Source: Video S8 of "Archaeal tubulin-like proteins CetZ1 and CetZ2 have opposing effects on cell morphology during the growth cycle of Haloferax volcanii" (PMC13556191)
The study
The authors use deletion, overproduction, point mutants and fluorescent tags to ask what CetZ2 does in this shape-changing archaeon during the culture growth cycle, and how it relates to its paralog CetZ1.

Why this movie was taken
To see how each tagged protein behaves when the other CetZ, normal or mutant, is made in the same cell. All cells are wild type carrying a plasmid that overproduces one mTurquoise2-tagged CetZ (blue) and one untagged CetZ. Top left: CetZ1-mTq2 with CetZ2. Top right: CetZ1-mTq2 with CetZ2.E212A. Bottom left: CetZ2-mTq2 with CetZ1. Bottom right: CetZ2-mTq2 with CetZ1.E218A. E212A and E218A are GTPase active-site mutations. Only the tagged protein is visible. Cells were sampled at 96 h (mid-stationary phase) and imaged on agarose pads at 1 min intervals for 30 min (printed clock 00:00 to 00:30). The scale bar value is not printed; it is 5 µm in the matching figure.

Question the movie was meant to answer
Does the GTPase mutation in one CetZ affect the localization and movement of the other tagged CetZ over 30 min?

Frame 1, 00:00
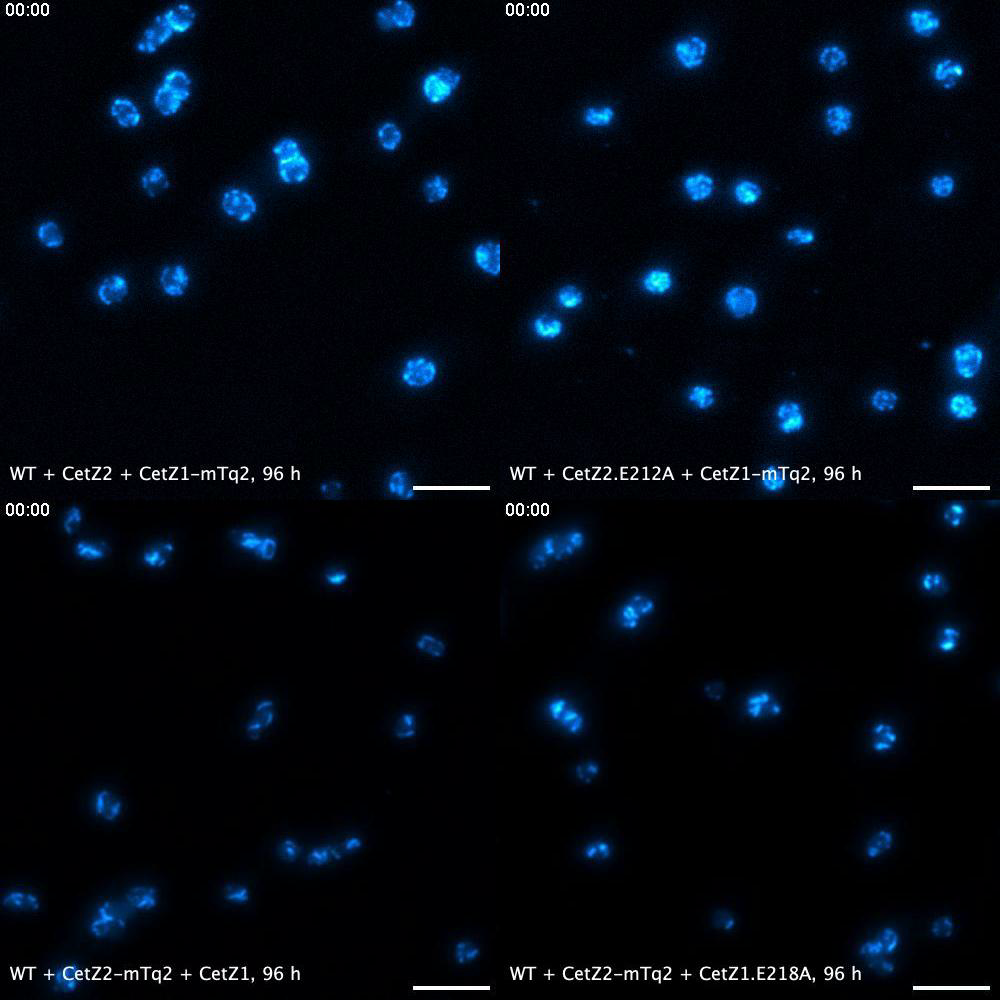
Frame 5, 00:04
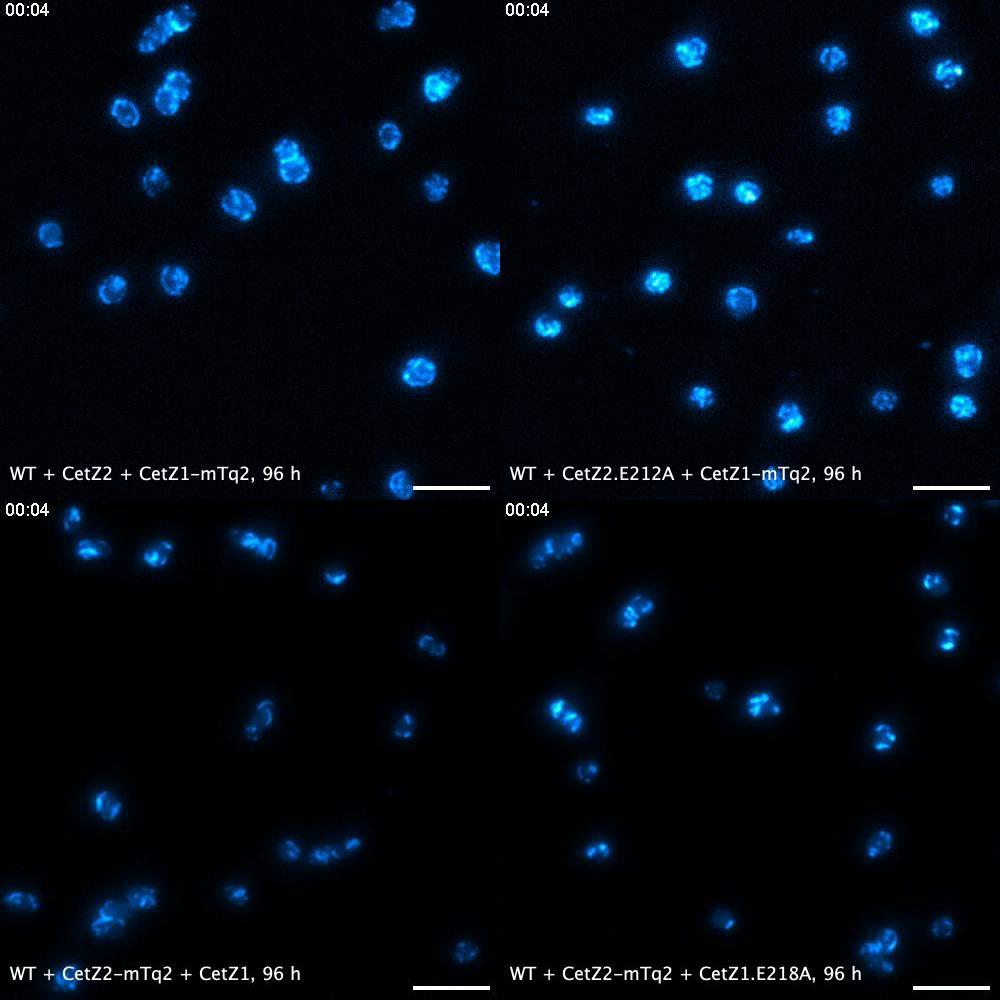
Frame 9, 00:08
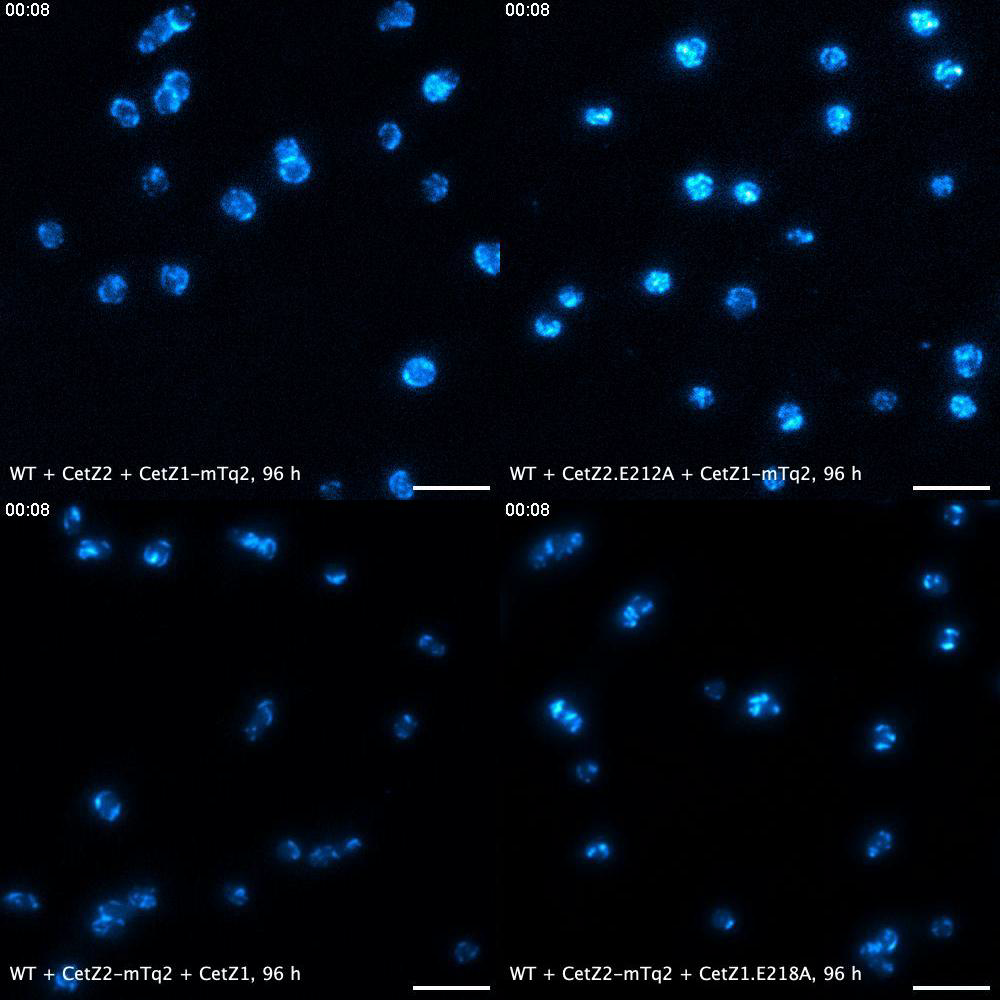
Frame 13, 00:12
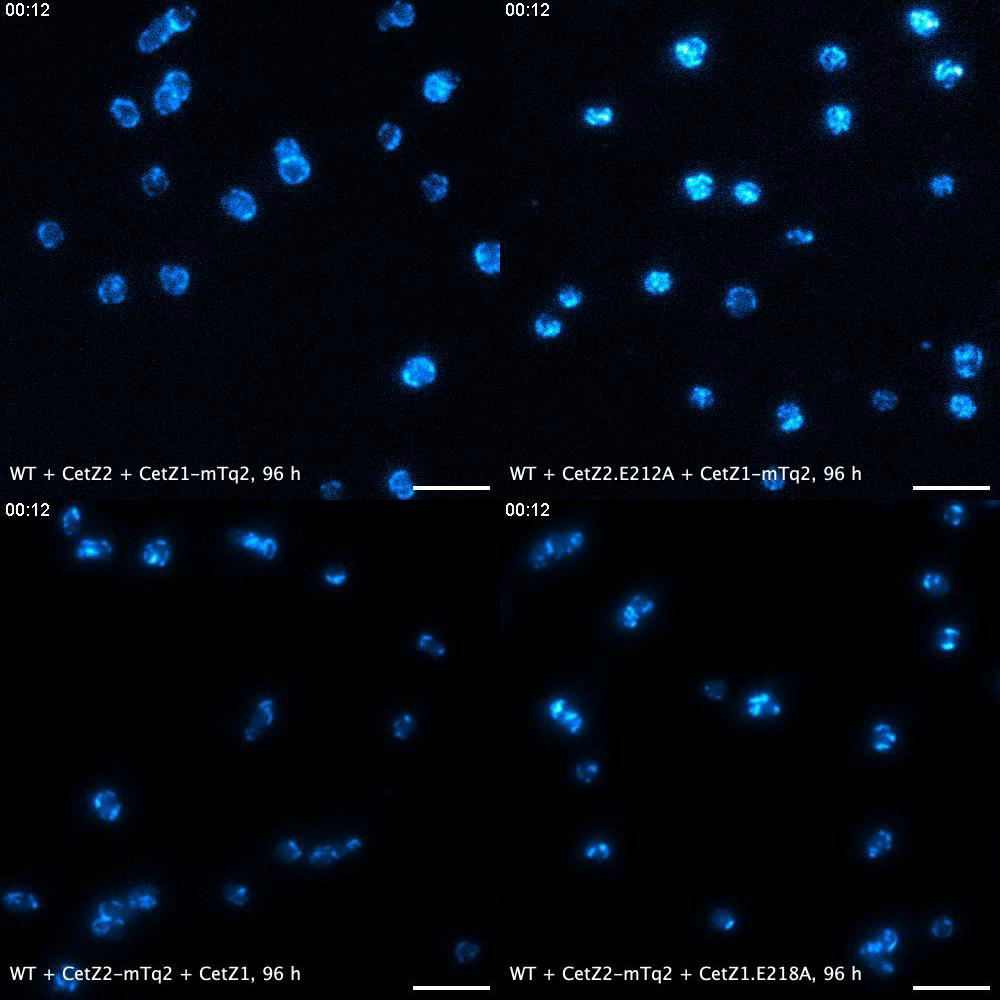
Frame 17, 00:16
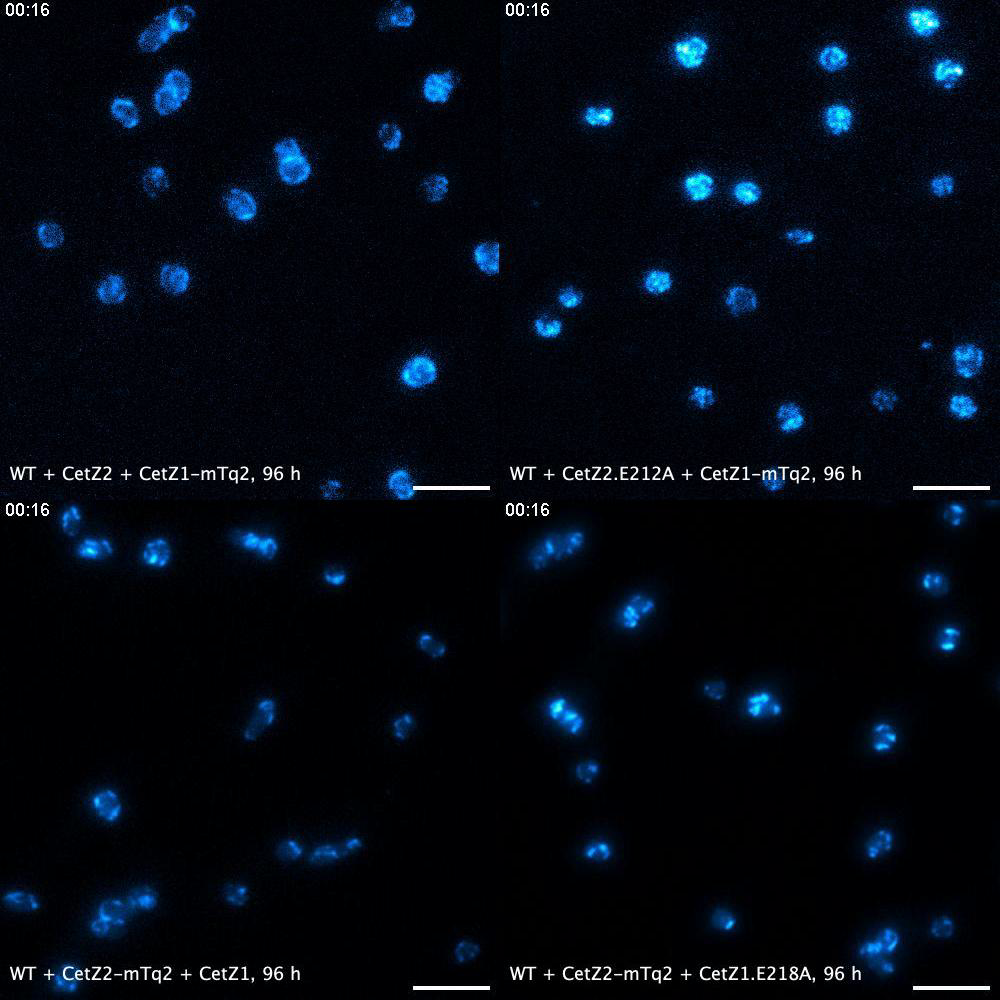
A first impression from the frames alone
Each GTPase mutant immobilises the other CetZ without removing its structures, in both directions. Seen: CetZ1 clusters and CetZ2 bars keep their positions cell by cell beside a mutant partner from the first minutes, while both rearrange beside a normal partner. Earlier notes put a typical cell's start-to-end pattern correlation at about 0.96-0.97 with mutants, against 0.69-0.76 with normal partners. Assembly at the envelope and movement are therefore separable, and each paralog's movement is sensitive to the other's active site although native copies are present. Inference: stalled subunits poison a mixed polymer or occupy a shared envelope site. The tagged protein's own GTPase is intact, so its own hydrolysis does not suffice for movement.

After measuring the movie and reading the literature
Each stalled archaeal tubulin holds its partner still
When one of two related tubulin-like proteins in an archaeon carries a mutation meant to stop it using its fuel (GTP), the other still forms patches but they hardly move in 30 of the 32 cells or cell clusters measured here; the authors already report and measure this slowing.

CetZ1 and CetZ2 form patches and short filaments at the edge of stationary-phase Haloferax cells. The claim is that a GTPase mutant of either one immobilises the other without removing its structures.

Three tests that would settle the cause cannot be run here: photobleaching recovery, in vitro co-assembly, and matched levels. What is seen is strong stabilisation. The starting pattern is kept (correlation at least 0.81) in 17 of 19 CetZ1 cells or clusters beside CetZ2.E212A and 13 of 13 CetZ2 ones beside CetZ1.E218A, against 0 of 13 and 2 of 12 beside normal partners. Median correlations are 0.91 and 0.94 against 0.54 and 0.62. Simulated static cells with real end-of-movie noise score 0.97-1.00, so noise does not explain the moving fields. This is one field per condition.

Several measurements narrow the claim. All mutant-partner cells score below their static simulation, although so do the tagged mutants. CetZ1 beside CetZ2.E212A is less still than tagged CetZ1.E218A, while CetZ2 beside CetZ1.E218A matches tagged CetZ2.E212A. 'Immobilises' is thus too strong for CetZ1. Two low-scoring cells in the E212A field look mainly bleached. Focus steps differ only modestly.

Other movies show that stillness is not specific to mutants. CetZ2-mTq2 alone is nearly still at 72 h and 120 h (17/17 and 10/10), and without CetZ1 (8/10). CetZ1-mTq2 changes most without CetZ2 (0.20). So the CetZ2 mutant acts as a brake, and the inference that the tagged protein's own hydrolysis does not suffice holds at most in its presence.

The paper reports the result for this movie, with focus speeds from two replicates and the wording 'partially stabilized', then greater overlap of the two proteins when either is mutant, and proposes direct or indirect co-assembly. I could not open Fig 6. Fig S6 adds that localisations grow beside a mutant and that tagged protein levels are unequal; Fig S7 shows the CetZ2 mutant alone is still.

The best explanation, inferred, is that subunits expected not to hydrolyse GTP stabilise an assembly shared by, or linked to, both proteins. Culture state, level, or a shared envelope site remain possible. A related idea exists for plant FtsZ1 and FtsZ2, where the GTPase of one partner appears to set turnover of the other. The finding is real, not total, and already published with this movie; only the per-cell count is added.

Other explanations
1. Culture or cell state, about 0.2. Seen: CetZ2-mTq2 with no mutant scores 0.95 at 72 h and 0.98 at 120 h, against 0.46 at 96 h (the paper says the same), so a shift in timing or health would look the same. Against: two replicates in Fig 6D and two separate pairs.
2. Protein level, about 0.1-0.15. Fig S6B, read by eye: CetZ2-mTq2 cell signal about half as high with E218A; CetZ1-mTq2 broader and shifted up with E212A. Against: opposite shifts, same arrest; within-movie brightness matching keeps the gap, but display scaling may differ between panels, so this test is weak.
3. Shared envelope site or mechanics with no co-assembly, about 0.1-0.15: untested.
4. Bleaching, noise or drift: static simulation and alignment speak against, under 0.03. They contribute to the two low E212A cells.

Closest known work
PMC13556191 (opened): the same finding, movie and both directions, with tracked speeds from two replicates. Left as new: only a per-cell pattern count.
PMC8142252 (opened, passages): nearest outside work. Plant FtsZ1 raises FtsZ2 turnover; earlier recovery data cited there suggest this needs FtsZ1 GTPase, probed with a T7-loop mutant, D275A. Same: partner hydrolysis governs turnover. Differs: plant FtsZ, in vitro or yeast, and one direction in the passages read.
PMC12343686 (opened, passages): FtsZ1 core speeds FtsZ2 in co-assembled filaments; no reciprocal inactive mutants seen there.
PMC9856176 (opened, passages): CetZ2 mutant overexpression inhibits rod formation; no dynamics seen.
Abstract only: PMC11621097, PMC9975276.

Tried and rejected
Rejected: noise or bleaching as cause of the low left-hand values; brightness difference, within the limits of display scaling; drift; re-used fields in the compared panels: best image match 0.17-0.22 for the four pairs checked. Withdrawn: my earlier claim that arrest is near complete in both directions, since the CetZ1 pair falls short of the tagged mutant. Weakened: 'own hydrolysis does not suffice', because CetZ1-mTq2 changes most in delta-cetZ2. 'Without removing its structures' holds; 'unchanged structures' would not (Fig S6C).

